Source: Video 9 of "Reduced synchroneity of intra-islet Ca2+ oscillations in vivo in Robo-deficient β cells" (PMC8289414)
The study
The authors use mice in which Robo1 and Robo2 are deleted selectively in β cells (Robo βKO), known from earlier work to have altered arrangement of endocrine cell types in the islets of Langerhans. They use intravital microscopy of the pancreas in anaesthetised mice to ask how islet architecture relates to islet function.

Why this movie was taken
It is part of a check on delivery of glucose from the blood. It shows one islet in the pancreas of a living Robo βKO mouse; a separate movie shows a control. The fluorescent glucose analog 2-NBDG (gray, the only channel shown) was injected through a tail vein catheter during recording (50 µl of 5 mg/ml). Single panel, single optical plane, multiphoton, 20x objective, 512 × 512 pixels, 1 frame per second. The printed clock runs from 0 to 15 s; how its zero relates to the moment of injection is not stated. No scale bar; the islet edge and vessels are not labelled.

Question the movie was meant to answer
When and where does the glucose analog signal appear across the imaged tissue?

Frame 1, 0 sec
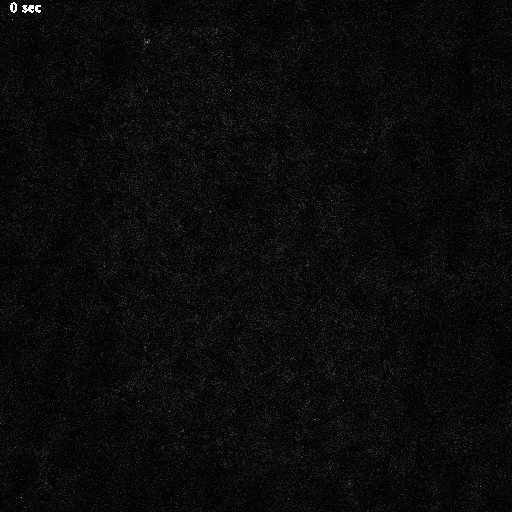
An islet of Langerhans is a cluster of endocrine cells embedded in exocrine pancreas. Arterioles feed its dense capillary bed, and islet capillaries are known to be fenestrated, so glucose passes readily from plasma into the narrow spaces around the cells. Mouse β cells then take it up, largely through GLUT2, and its metabolism triggers insulin release. In this mouse the β cells lack Robo1 and Robo2, receptors for Slit guidance cues, and the endocrine cell types are known to be abnormally arranged. The experiment asks whether blood still delivers glucose promptly throughout such an islet. 2-NBDG should first mark plasma, then tissue as it leaves the vessels. Over a few seconds its signal would mainly report perfusion and exchange; glucose transporters can carry it into cells, but brightness alone cannot separate uptake from extracellular tracer.

At clock zero the tissue has not yet received a detectable bolus: even with tenfold brightening, no vessel stands out from the noise. The faint, patchy signal, slightly stronger through the middle of the field, is probably cellular autofluorescence plus detector noise. That broad central area might be the islet, but nothing here confirms its boundary. This frame serves as the baseline for tracer arrival.

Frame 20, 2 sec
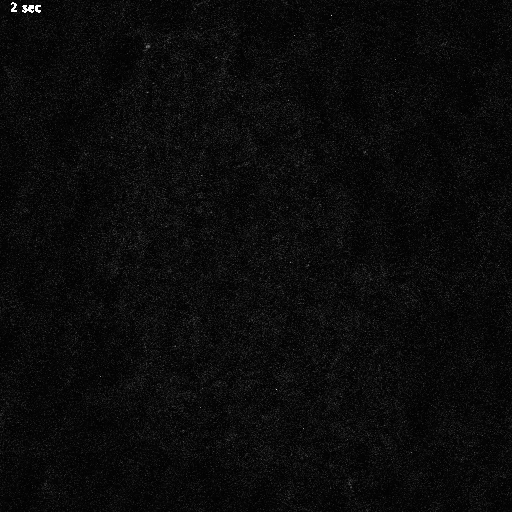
Plasma carrying 2-NBDG has still not reached this tissue in detectable amounts: two seconds on, no vessel has lit up and the signal has not risen beyond frame-to-frame noise, inside the broad central area or around it. The bolus is probably still travelling from the tail vein through the right heart, lungs and left heart before it can enter the pancreatic arteries. Because the clock's zero is not tied to the injection, this wait cannot be read as slow islet perfusion.

The faintly brighter central area, one small bright spot near its edge and a dark patch beside that spot all persist. They therefore look like real tissue differences, which fits the autofluorescence suggested earlier, with noise on top. The dark patches could be vessels whose plasma does not yet carry tracer, or simply weakly fluorescent tissue; if they are vessels, they should brighten early when the bolus arrives.

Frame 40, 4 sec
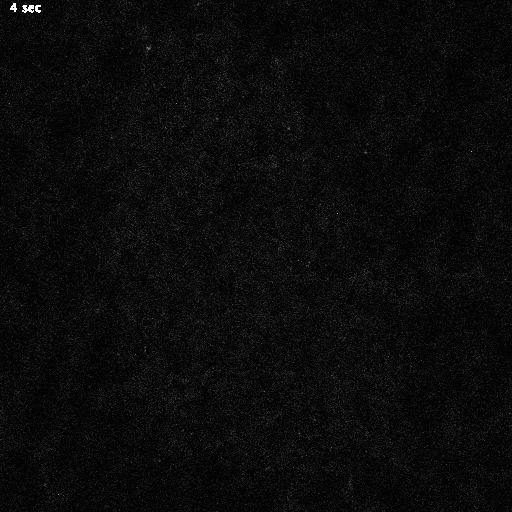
The islet and its surroundings are still waiting for the tracer: no vessel has filled with 2-NBDG by clock 4, and the tissue signal has not risen beyond the flicker between frames. The baseline therefore now covers four seconds, and any later rise can be judged against it.

The dark patch beside the small bright spot looks less distinct than at clock 2, but it has not become brighter than its neighbours, as a vessel filled with labelled plasma would. Slight tissue movement through the single optical plane, probably from breathing or pulse, could soften it just as well, so this does not settle whether the patch is a vessel. A faint speck in the central area appears only in this frame and cannot be taken as tracer arriving. The absence of signal so far says nothing about how well this Robo βKO islet is perfused.

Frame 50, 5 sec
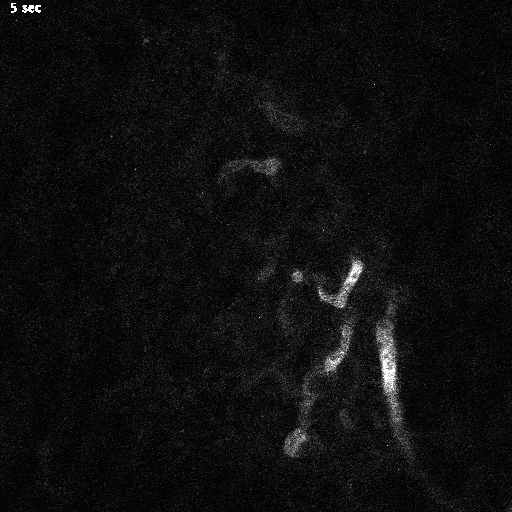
The bolus has now reached the pancreas: between clock 4 and 5, plasma carrying 2-NBDG entered several vessels that had been invisible. The brightest are a smooth, fairly straight vessel and, beside it, a tortuous one that appears as separate segments, probably because it weaves through the single optical plane. The straight vessel may be a feeding arteriole and the winding one an islet capillary, but shape alone cannot settle this. Fainter curved segments farther into the central area show that tracer is already there too, less concentrated or partly out of focus. With one frame per second and line-by-line scanning, neither flow direction nor filling order can be read.

The tracer is still mostly inside vessels, since their edges are distinct and the tissue between them stays near baseline. This is therefore perfusion, with no detectable exchange or uptake yet. The dark patch noted earlier has not filled with these first vessels, which weakens the idea that it is an early-filling one.

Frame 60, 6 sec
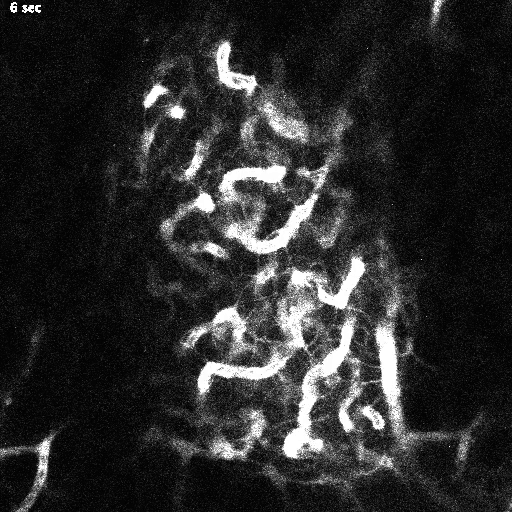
The bolus now perfuses the islet along its whole length: within one second a dense tangle of winding capillaries has filled with 2-NBDG, and the vessels lit at clock 5 have brightened to saturation. This dense bed supports reading the central area as the islet. The surrounding, probably exocrine, tissue shows mostly sparse, dimmer vessels running around dark, acinus-sized areas, so its plasma signal lags or its capillaries are fewer in this plane. One exocrine vessel well away from the islet is already almost as bright as the islet's own, so some exocrine blood arrives without waiting for the islet in view.

Tracer is also starting to leave the blood. Fine threads now extend from the vessels and outline dark, cell-sized bodies, as expected if 2-NBDG crosses the fenestrated walls and spreads through the narrow spaces between endocrine cells. Some of the haze may be out-of-focus vessels, but thin outlines are harder to explain that way. The dark cell interiors give no sign of substantial uptake. The straight vessel lies along the islet's flank and appears to join surrounding branches, so its role as a feeding arteriole remains unproven.

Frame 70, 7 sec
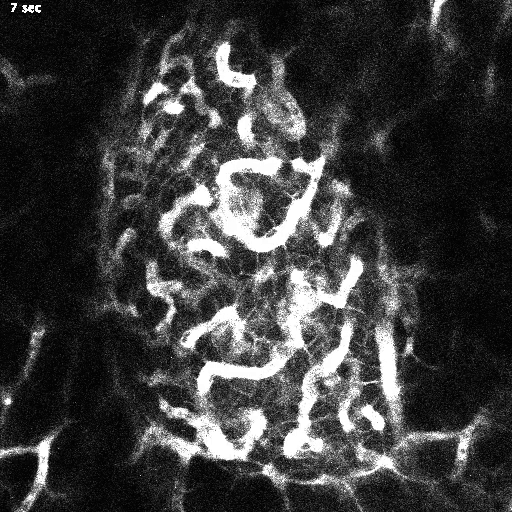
The last part of the islet's capillary bed is now filling. The flank opposite the straight vessel, largely dark at clock 6, now carries tracer in several winding segments, and the central loop has brightened almost all the way round. This flank lags the middle of the islet by about a second and the first-filled flank by about two, probably because its capillaries lie downstream or have a longer or separate feed.

The exocrine vessels are catching up too: branches bordering the islet have brightened and now outline dark acini, so some of their earlier sparseness was delay. This order fits blood draining from islet to acinar capillaries, but also parallel supply with different transit times; the exocrine vessel that filled together with the islet favours some parallel supply. Flow direction is not resolved.

2-NBDG also keeps leaving the plasma. Fine threads around endocrine cells are clearer and more widespread, including inside the loop, which strengthens the case for spread through intercellular spaces. Many cell bodies stay darker than their outlines, so substantial uptake is still not evident.

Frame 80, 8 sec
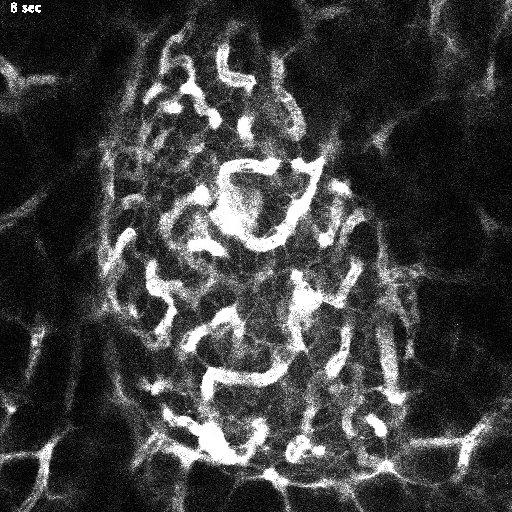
The concentrated front of the bolus is now leaving the vessels it reached first, while later branches are still filling. The straight flank vessel and its winding neighbour, both saturated at clock 7, have dimmed, as have several capillaries that keep the same outline, so more dilute plasma is probably replacing the peak. Meanwhile capillaries along the opposite flank have brightened and joined into longer paths, and exocrine vessels now outline more acini. Early vessels fading as late ones rise fits a short bolus passing with different transit times, though it still does not prove islet-to-acinar flow.

A few wide segments joined to capillaries run the other way: hazy or only partly filled at clock 6, they became largely saturated over clock 7-8, after the capillaries attached to them.

The end of the islet near the straight vessel has moved about 3 µm, probably with a breath, which could explain the gap in the winding vessel; the other end held still.

The threads between endocrine cells are fainter, so tracer may be spreading or returning to plasma. Many cell bodies remain dark, so substantial uptake is still not evident.

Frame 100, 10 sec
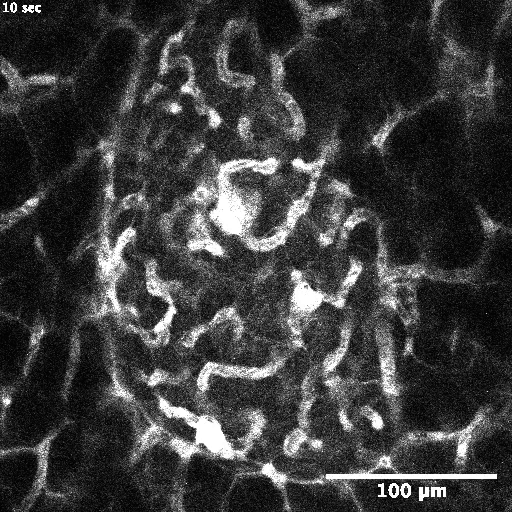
The peak of the bolus is now washing out of the islet, and the blood is carrying it on into later vessels. Most capillaries, including the central loop, dim over these two seconds while keeping their outlines, so they remain perfused but with more dilute plasma. Vessels along the islet's opposite flank stay bright, and several exocrine branches between acini strengthen. One branch leaving the straight vessel's flank lights progressively outward, which fits drainage from the islet. Its tracer edge creeps at only about 15 µm/s, though, whereas the bolus crossed the islet within about a second, so slow spread or a second inflow could also produce this.

The wide segments stay saturated. They may be collecting venules that received tracer late, or vessels running steeply through the plane, which would put more plasma in the light path.

The scale bar, now shown, makes the islet roughly 165 µm wide. Its threads between cells have largely faded into an even haze, still brighter than the dark acini. Extracellular tracer has probably spread out or returned to plasma; some uptake could contribute, but no cells clearly fill.

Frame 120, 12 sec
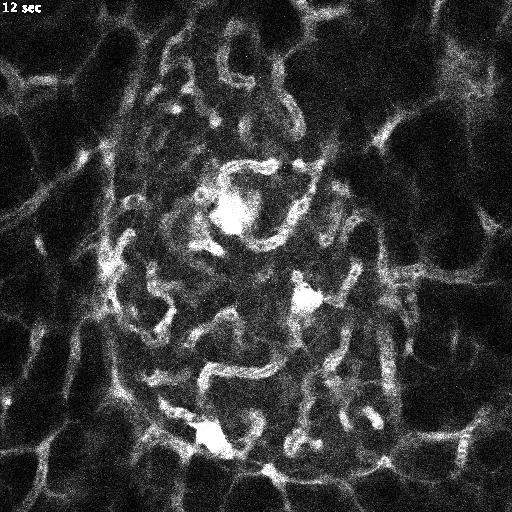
Washout is slowing: the islet's capillaries dim only modestly over these two seconds and keep their outlines, so they still carry diluted 2-NBDG after the sharp peak has passed. As plasma signal falls, slightly darker cores and cross-bands appear within several lumens, including the central loop and an exocrine branch. These are probably red blood cells, which exclude the tracer, and they fit continuing perfusion.

One exocrine branch joining the islet's opposite flank was bright mainly at its far end at clock 10. Its stretch nearest the islet has since brightened almost threefold, which suggests late tracer moving toward the islet border. The far end is dimmer only in this frame, which passing red cells or focus could explain, and the advance is far slower than the bolus was, so direction stays tentative. The branch on the other flank still brightens outward. Traffic may therefore run both ways, as recordings of red cells in mouse islets have found (PMC10378168).

The wide segments remain saturated, which hides any change inside them. The islet's intercellular haze still exceeds that of the acini, consistent with retained extracellular tracer and perhaps some uptake, but no cell bodies distinctly fill.

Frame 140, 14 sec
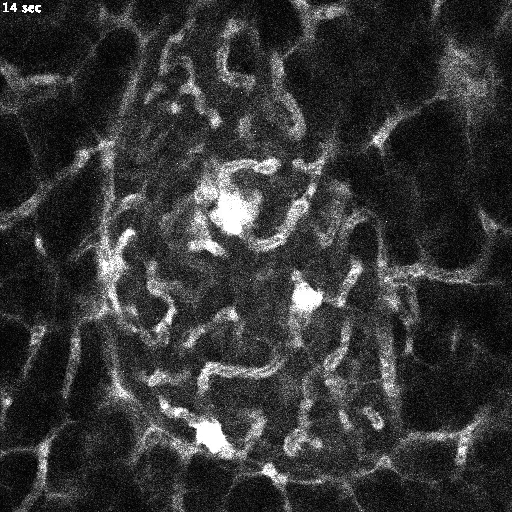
The islet's blood is settling toward a diluted, fairly steady tracer level: over these two seconds the capillaries dim by only about a tenth, and none newly fills or empties. The first pass is largely over. A mouse's blood volume is known to circulate in several seconds, so returning, mixed 2-NBDG is probably replacing part of what washes out. Exocrine tissue behaves differently: a hazy patch about 30 µm across between acini is still slowly brightening, so tracer is probably still arriving there through a late vessel below the plane, leaking out or being taken up.

Several lumens, including the central loop and a long bent capillary, show paired bright margins around a slightly darker core. A central file of red cells would do this, although tracer in the space around the wall could too. Tissue shifted briefly at clock 13 and returned, probably with breathing, so small local changes are not flow events.

The wide segments stay saturated although attached capillaries have long dimmed. Since they also filled after those capillaries, slow-clearing collecting venules remain possible, as does a deep column of plasma; saturation hides any decline. Haze between islet cells persists above the dark acini, but no cell body fills, so delivery is shown and uptake is not.

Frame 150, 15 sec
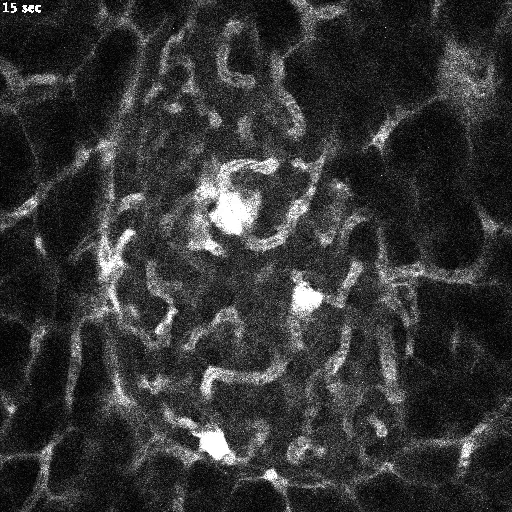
The islet remains in the slow phase after the first pass: its capillaries and the exocrine vessels still carry diluted 2-NBDG, and none has clearly filled or emptied over this last second. The hazy exocrine patch alone is still brightening slightly. Most local differences come from tissue displacement: capillaries and a saturated segment at one end of the islet shift together by about 3 µm and some blur. The long bent capillary lies in this displaced part, so a changed cut through its lumen probably explains why it now looks evenly filled, while part of the central loop, which held still, keeps paired bright margins. The dark core is only tentative evidence of flow.

Across the movie, tracer reached the tissue between clock 4 and 5, filled most of the islet bed within about two seconds, and rose in many exocrine branches about a second and a half later than in typical islet vessels. Blood therefore delivers the glucose analog promptly throughout the imaged plane of this Robo βKO islet. Haze between its cells has stayed nearly level since clock 10 while plasma signal fell, so some tracer has probably been retained outside the vessels, but uptake remains unshown, and comparison with normal delivery needs the control movie.

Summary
Blood delivers glucose to an islet through a dense capillary bed, and glucose then crosses the capillary walls to reach the endocrine cells. In this Robo βKO islet, tissue stayed at baseline through clock 4. By clock 5, plasma carrying 2-NBDG had entered a straight flank vessel, a winding neighbour and, faintly, deeper capillaries. Capillaries along the whole islet filled by clock 6, and most of the opposite flank by clock 7-8. One exocrine vessel away from the islet filled with it at clock 6, but many exocrine vessels strengthened at clock 7-10.

Fine threads outlining dark cell bodies at clock 6-7 suggest that tracer spread between endocrine cells, as fenestrated capillaries would allow. From clock 8 the earliest vessels dimmed as the bolus peak passed. By clock 12-15 capillaries carried a lower, slowly changing signal, probably diluted and recirculating plasma, while a few wide segments stayed saturated and an exocrine patch still brightened. Haze between islet cells persisted above the dark acini, but no cell bodies distinctly filled. The movie therefore shows perfusion and probable exchange, not uptake or insulin release.

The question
The movie answers when and where signal appears clearly for this plane. Signal is absent at clock 0-4, first appears in a few vessels at clock 5, extends through most of the islet at clock 6-7, and reaches the remaining flank and many exocrine branches by clock 8-10. Thus the altered islet receives tracer across its width, about 165 µm, within about two to three seconds of first arrival.

The study's control movie runs closely alike: tracer first shows at clock 5 and most vessels in its field have filled by clock 7. This argues against a gross delivery defect, but it compares one islet of each kind and neither clock is tied to injection. One-second frames, saturation and a single plane leave flow direction, concentration and cellular uptake unresolved.

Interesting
1. Wide segments may be collecting venules. They were hazy or partly filled at clock 6, largely saturated by clock 8 after their attached capillaries, and stayed saturated as those dimmed. A deep plasma column or local leakage could also keep them bright. Moderate confidence that they filled late, low that they are venules. Test with faster volumetric, unsaturated imaging and a non-leaking dextran.

2. Islet and exocrine blood supplies may be partly parallel. Many exocrine branches lag the islet, but one filled with it; one branch lit outward from the islet flank and another toward it. Recordings of red cells in mouse islets have found flow both ways (PMC10378168). Moderate confidence in parallel supply; low in direction, because both edges crept at only about 15 µm/s. Test by tracking labelled red cells.

3. Threads between cells appeared within about a second, then faded to haze. They may be interstitial channels exchanging rapidly with plasma, and similar threads in the control islet suggest a normal feature. Moderate confidence; out-of-focus capillaries contribute. Test by co-injecting a small impermeant dye and a large dextran, and separately blocking glucose transport.

